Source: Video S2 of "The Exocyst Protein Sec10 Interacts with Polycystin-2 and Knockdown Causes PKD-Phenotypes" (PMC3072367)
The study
The authors reduce Sec10, one of the eight proteins of the exocyst membrane-trafficking complex, in cultured kidney cells and in zebrafish embryos, and examine cilia, kidney development and a possible link to the polycystic kidney disease gene pkd2.

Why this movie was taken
Unlike mammalian kidney cilia, cilia in the zebrafish pronephros (embryonic kidney) are normally motile. This embryo was injected at the one-to-8-cell stage with 15 ng of a splice-site morpholino against sec10 (sec10e2i2-MO1). It is filmed live at 2 days post fertilization, in lateral view, with a 60x water-immersion objective on an upright microscope. A companion movie shows an uninjected embryo. Single greyscale panel; no fluorescent marker is mentioned, and the exact contrast method is not stated. Recorded at 100 frames/s and saved for playback at 16 frames/s; the file has 200 frames, so about 2 s of real time if none were dropped. No clock or scale bar is visible.

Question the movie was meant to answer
In an embryo injected with sec10 morpholino, do the pronephric cilia move, and if so, how?

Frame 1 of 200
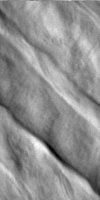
The pronephros is the embryo's working kidney: on each side, a single-layered epithelial tubule carries filtrate back toward the cloaca. Its cells extend apical cilia into the lumen, some singly and others, on multiciliated cells, in bundles. Dynein motors slide the axonemal microtubules past one another to bend these cilia; in normal zebrafish the bundled cilia beat in a corkscrew along their length and drive fluid toward the cloaca, with coordinated beating by about 50 hours [PMC9844391]. Sec10 belongs to the exocyst, which tethers secretory vesicles to their target membrane, and in cultured kidney cells it supports the building of cilia. Knockdown could therefore leave cilia missing, short, still, or beating abnormally, and filming at 100 frames/s tests which of these occurs.

Here, long, roughly parallel tissue boundaries cross the flank obliquely, as expected for a tubule and its neighbouring tissues in lateral view. The best candidate for the lumen is the narrow pale band between the two upper boundaries, because fine dark lines lie lengthwise inside it as cilia in a narrow tube would. Below the strongest boundary there are also parallel striations and a darker streak, but cell borders or fibres in adjacent tissue would look the same. No ballooned, cyst-like lumen is obvious in this short stretch. A single frame cannot show whether any cilia move, so motility remains open.

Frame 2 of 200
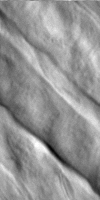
Cilia in the narrow pale band probably already change position within this 10 ms step. The fine dark lengthwise line that lay in the middle stretch of the band weakens, and another becomes distinct farther along, close to the lower edge. The band changes about twice as much as the epithelium beside it, while the tissue boundaries hold their positions, so neither noise alone, muscle contraction nor drift of the embryo explains it. A cilium beating at 20 to 30 cycles per second would cover about a fifth to a third of its cycle in this time, enough to move a line this thin to a new place.

The pale band is therefore the likely lumen. The striations below the lowest boundary keep their shape, which fits fixed tissue fibres or cell borders. One pair of frames cannot show a repeating stroke, so rhythm, waveform and rate remain open.

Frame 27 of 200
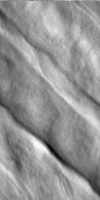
Ciliary bundles are beating in the pale band, which can now be taken as the tubule lumen. In its middle stretch, a thin dark streak flips between two places, one near the lower wall and one just across the midline, a swing of about a third of the lumen's width. It usually stays in the lower-wall position for only one frame and comes back after roughly 20 to 50 ms. Farther along, a second streak close to the lower wall appears and vanishes less often. The tissue on either side shows no such rapid change, so whole-tissue movement or noise would not produce it. At least some cilia therefore formed and kept working dynein despite the morpholino.

The broad layer below the band is probably tubule epithelium, since a fixed oblique line crossing it resembles a border between cells. Beyond it, fine granules rearrange slowly over tenths of a second without drifting one way, probably organelles jostling inside cells, far too slow to be ciliary beating. The stroke lasts only two or three frames, so its exact rate cannot be fixed, and nothing here reports fluid flow.

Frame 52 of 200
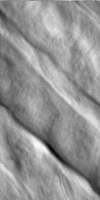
The cilia keep beating, and the bundles now stand out more clearly. After a fainter start, a dark streak snakes lengthwise through both active stretches of the lumen at about 0.4 s, as an undulating bundle seen side-on would. In the middle stretch the streak keeps switching between its two places, never holding either extreme distinctly for more than one frame; near the lower wall farther along, a streak is present in about a third of the frames, in short runs of one to three. The epithelial border and tubule walls stay fixed, so the bending is in the lumen.

The streaks stay nearly parallel to the tubule, as expected for cilia lying along a narrow lumen, and no particle is seen being carried past to report flow. The two stretches do not switch together, so neighbouring bundles, or parts of one long bundle, are at different phases. The lumen keeps its width, with no sign of distension in this stretch.

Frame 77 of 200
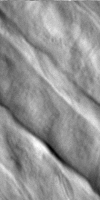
The ciliary bundle in the middle of the lumen beats rhythmically through this quarter second. Its dark streak alternates repeatedly between the place near the lower wall and the place just across the midline, returning to the same side about every 20 to 50 ms. A line that comes back to the same two places is what a cilium or bundle anchored at its base would give; debris drifting past would not return. Farther along, the streak beside the lower wall appears in separate short bursts, so that stretch is active but less regular. The epithelial border below holds still.

A small spot farther along the lumen stays put throughout. It is probably attached to the wall or lies above or below the lumen, so it says nothing certain about flow. The lumen's width is unchanged. Sec10 knockdown has not abolished motility here, though reduced number, length or beat quality remains possible.

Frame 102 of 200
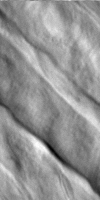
The cilia are still beating about one second into the recording, as vigorously as before. The streak in the middle stretch keeps changing sides, less evenly than in the previous quarter second, and near the end it stays just across the midline for about three frames. The streak beside the lower wall returns in four short bursts. Change inside the lumen remains well above that of the epithelium, and nothing new begins.

Beating cilia must retain working dyneins and ATP. That is compatible with Sec10 knockdown: the exocyst delivers membrane cargo and does not itself drive the stroke, and a splice morpholino spares maternal, already spliced transcripts. Residual Sec10 could therefore have supported ciliary assembly, though this movie does not measure it. The lumen does not widen, and the stationary spot reports no flow.

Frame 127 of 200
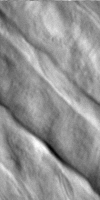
The bundles go on beating, with the middle stretch and the stretch beside the lower wall each keeping its own timing. Beside the lower wall the dark streak returns after 40 to 70 ms, each time for one or two frames, while in the middle stretch the streak switches sides faster, coming back to the lower-wall side after about 20 to 50 ms. The epithelial border and outer tissue stay fixed.

These unequal intervals mean that no single slow cycle governs the lumen. Each bundle seems to bend repeatedly with some variation, either in the stroke itself or in how well it lies in focus. Continued periodic bending means dynein activity is still being coordinated along these axonemes despite Sec10 knockdown. The attached spot and luminal width are unchanged, so flow remains untested.

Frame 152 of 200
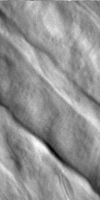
The cilia keep beating, but the visible stroke is somewhat weaker in this interval. In the middle stretch the streak holds the position just across the midline for about three frames early on, then both stretches are faint for roughly a tenth of a second; clear streaks return in the lower-wall stretch and then, boldly, in the middle of the lumen at about 1.5 s. The lumen still changes several times more than the epithelium, so the cilia did not stop. A bundle tilting partly out of the focal plane, or a smaller stroke, would look like this, and the movie cannot tell which.

The epithelial border stays fixed, so the tissue did not shift out of view. Sustained movement still points to working axonemal dyneins after Sec10 knockdown. Luminal width is unchanged, and nothing carried along the lumen reveals flow.

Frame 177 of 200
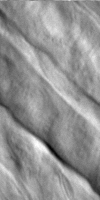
The middle bundle beats at its most regular at the start of this interval. For about 80 ms its streak changes sides at nearly every frame, so it returns to the same place every 20 ms, an apparent rate near 50 per second. That is the fastest rhythm filming at 100 frames/s can show, so the true beat could be this fast or faster. Both stretches then fade for a few frames, after which the streak beside the lower wall becomes dark and frequent, appearing in most of the last dozen frames. The epithelial border holds still.

The wall's bright margin looks split when this dark streak lies against it, so the splitting is probably a cilium or bundle beside the wall, not a change in the wall. A bend may be travelling along it, but with only two frames per stroke the direction cannot be read. The luminal width and the attached spot are unchanged, so flow is still untested.

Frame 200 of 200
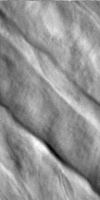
The cilia beat vigorously to the end of the recording, about two seconds in all. Early in this interval the middle streak again changes sides frame by frame, returning every 20 ms, and the streak beside the lower wall is present in almost half of the frames, in runs of up to three, more often than at the start of the movie. The epithelial border and outer tissue stay fixed, and the lumen changes far more than they do.

Some cilia therefore assembled and still beat after sec10 morpholino injection; they are not wholly absent or paralysed. The exact rate remains uncertain, because a stroke this fast is close to the sampling limit. If motility is largely spared, any kidney defect might instead reflect faulty delivery of membrane proteins such as the pkd2 product, polycystin-2, but that is a guess this movie cannot test. The attached spot and luminal width remain unchanged, leaving flow unmeasured and showing no dilation here.

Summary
The pronephric tubule is a ciliated epithelial tube. Dynein-driven bending of its apical cilia helps propel filtrate toward the cloaca, and exocyst-dependent membrane delivery may help build those cilia. In this morphant, the narrow pale band is the lumen, and the broad layer with a fixed oblique cell border is probably its epithelium. Rapid change is confined to the lumen and is present from the first 10 ms to 2 s without stopping. In the middle stretch a thin streak, best read as a cilium or ciliary bundle, flips between a place near the lower wall and one just across the midline, about a third of the lumen's width apart, often returning every 20–50 ms. Farther along, a streak beside the lower wall comes and goes less regularly. Movement looked weaker for about a tenth of a second around 1.4 s, then recovered. The lumen kept its width, and nothing carried along it revealed flow. Granules in deeper tissue rearranged only slowly and in place.

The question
Yes, pronephric cilia move after sec10 morpholino injection, which rules out their complete loss or paralysis here. The change between successive frames is about five times larger (as variance) in the lumen than in the epithelium in every interval. The two positions of the middle streak alternate, as expected for an anchored cilium or bundle swinging from side to side; the intervals ending at frames 77, 177 and 200 show this best. Its apparent rate is roughly 34–46 per second, but this lies close to the 50 per second limit of the recording, so a faster beat could be disguised. The second stretch shows no single clear rate. In the companion movie of an uninjected embryo, similar fast movement is confined to the lumen, with apparent rates of 42–44 per second in two stretches and about 6 in another. Motility in the morphant is therefore not obviously slowed, but one embryo each, viewed in different stretches, cannot show that beating is normal. Full waveform, flow and degree of knockdown are unmeasured.

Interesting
1. The moving streaks fall into two stretches separated by a quieter spot, and the two do not keep step. They could be two bundles, or one long bundle with a point of little sideways motion; in normal zebrafish these bundles beat in a corkscrew [PMC9844391]. Confidence is high in the pattern and low in its cause. A ciliary membrane label imaged in several focal planes would distinguish these.

2. The middle bundle sometimes changes sides at every frame. Its beat could be just under 50 per second or above it, because both look alike at 100 frames/s. Confidence is high that it is fast and low about the number. Filming the same stretch at 400 frames/s or more, in morphants and controls, would settle it and show which way bends travel.

3. The lumen stays narrow while its cilia beat. Fluid clearance may be adequate here, or dilation may lie elsewhere, such as nearer the glomerulus, or develop later. Confidence is high that this stretch does not widen in 2 s, but low about the cause. Tracking injected fluorescent dextran and measuring the whole tubule in morphants, controls and sec10 mRNA-rescued embryos would test it.

